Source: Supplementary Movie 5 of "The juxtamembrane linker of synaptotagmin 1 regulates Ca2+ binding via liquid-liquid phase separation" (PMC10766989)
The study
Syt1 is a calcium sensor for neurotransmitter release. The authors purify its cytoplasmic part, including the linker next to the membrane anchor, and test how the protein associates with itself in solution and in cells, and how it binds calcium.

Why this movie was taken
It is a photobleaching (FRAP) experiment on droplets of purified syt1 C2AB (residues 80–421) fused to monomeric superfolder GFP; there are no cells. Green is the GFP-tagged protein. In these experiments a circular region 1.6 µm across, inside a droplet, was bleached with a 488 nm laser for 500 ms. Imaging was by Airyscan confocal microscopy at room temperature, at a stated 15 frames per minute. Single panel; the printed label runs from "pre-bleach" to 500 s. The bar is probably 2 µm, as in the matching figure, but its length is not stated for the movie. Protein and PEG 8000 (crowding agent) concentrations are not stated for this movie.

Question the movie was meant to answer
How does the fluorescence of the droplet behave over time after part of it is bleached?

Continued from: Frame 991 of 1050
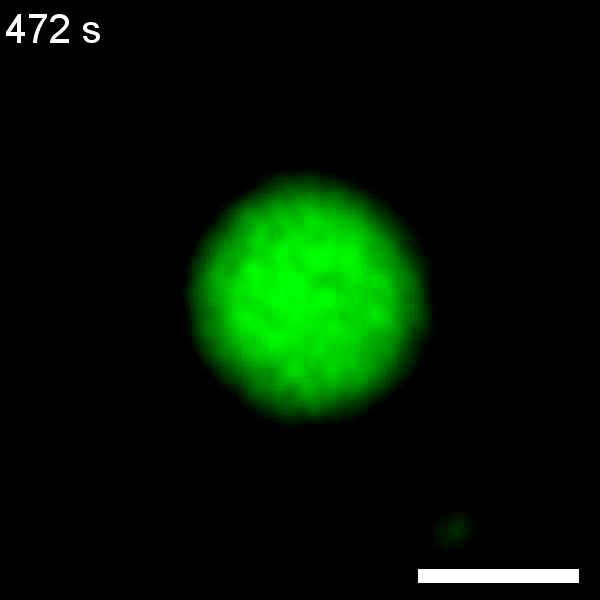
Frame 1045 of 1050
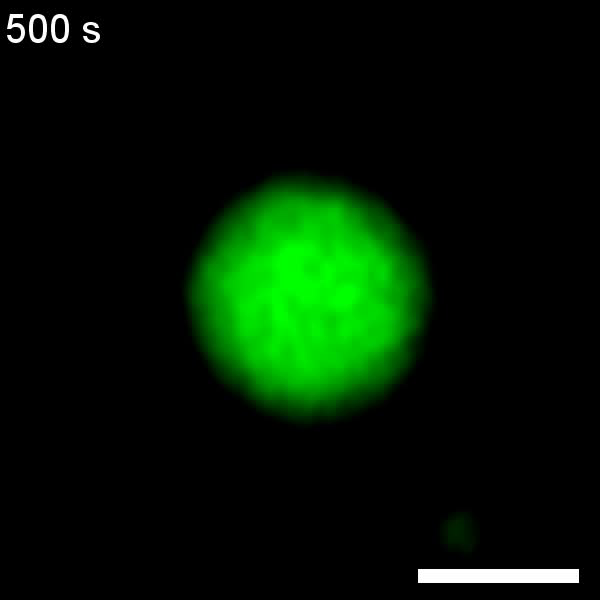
Syt1 is close to evenly mixed in the condensate at 500 s, but a shallow slope remains: between 472 and 500 s the bleached side averages about 9% dimmer than the side opposite, although no single image shows a patch. The small neighbour is down to about a third of its original signal, and the large droplet's outline is 4–5% narrower while its interior is 7% brighter. Focus drift, or compaction of one droplet and dissolution of the other, could explain these; fading from imaging light could not.

Over the whole movie, the contrast left by the pulse halved in about 65 s and had fallen by about six sevenths at the end. That resembles the 84% recovery and 64 s half-time this protein shows in published FRAP (PMC13598225). Most syt1 in this droplet is therefore mobile, though very slow, probably because each molecule makes many weak contacts that keep breaking and re-forming. The remainder may be slow diffusion across the droplet or a tenth or so of syt1 in longer-lived contacts. This shows molecular exchange, not liquid flow itself: a gel with short-lived crosslinks could also refill, and no fusion was seen.

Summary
Purified syt1 C2AB condenses into a protein-rich droplet without membrane or cell, probably held by many weak contacts that break and re-form. Before bleaching, msfGFP-tagged syt1 fills the droplet fairly evenly. The laser pulse destroys almost two thirds of the fluorescence in an off-centre patch, which is still distinct at 4 s, although free protein would cross that distance in under a second. Intact syt1 then moves in, presumably as bleached molecules move out. The patch fades in place while its border blurs, which favours diffusion over internal flow. Compared with the matching spot opposite, the bleached site is about 60% dimmer at 4 s, a third at 60 s, a fifth at 150 s, 13% at 300 s and 9% at 500 s. Single images look even from about 250 s only because mottling hides the remaining slope. If the bar is 2 µm, diffusion is roughly 0.001 µm²/s. Meanwhile the droplet's outline narrows, its interior brightens and its small neighbour fades.

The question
The bleached patch recovers gradually. A little under half of the lost signal returns in the first minute, the contrast with the opposite side halves in about 65 s, and about six sevenths of it has gone by 500 s. The movie answers this clearly in kind, and roughly in amount. Published FRAP on this protein gives 84% recovery with a 64 s half-time (PMC13598225). Most syt1 is therefore mobile but slow. The patch regains its pre-bleach brightness by about 400–450 s, but this overstates recovery, because the unbleached side rises to about a tenth above its own starting level. Display saturation, focus drift and bleached molecules remaining in the droplet limit the accuracy. Recovery alone also cannot distinguish a viscous liquid from a gel with short-lived crosslinks.

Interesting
1. The droplet's outline narrows by 4–5% by 500 s, its interior becomes about 7% brighter than before the bleach, and the small neighbour loses about two thirds of its signal. Both bodies drift sideways together, so focus drift is a likely cause. Compaction of the large droplet, or transfer of syt1 from the small one, would also fit in part. Low confidence in real loss or gain; z-stacks of unbleached droplets, with sparse illumination, would test it.

2. The patch seems to refill mainly from within the droplet: no bright rim forms, and the strip between patch and nearer edge, dimmed by the pulse itself, does not brighten relative to the far side by 36 s. Syt1 may cross the droplet's surface slowly, or too little may be dissolved to contribute. Moderate confidence for the first minute; bleaching whole droplets and measuring dissolved protein would separate these.

3. Recovery is fast, then slow. One diffusing population in a closed droplet predicts much of this, but a single rate refills the patch too slowly in the first minute and too fully at about three minutes. About a tenth of syt1 in longer-lived contacts fits better; early spontaneous recovery of msfGFP could mimic it. Low to moderate confidence in two populations; varying spot size and re-bleaching after ageing would test it. Linker mutants or calcium could show which contacts set the rate.

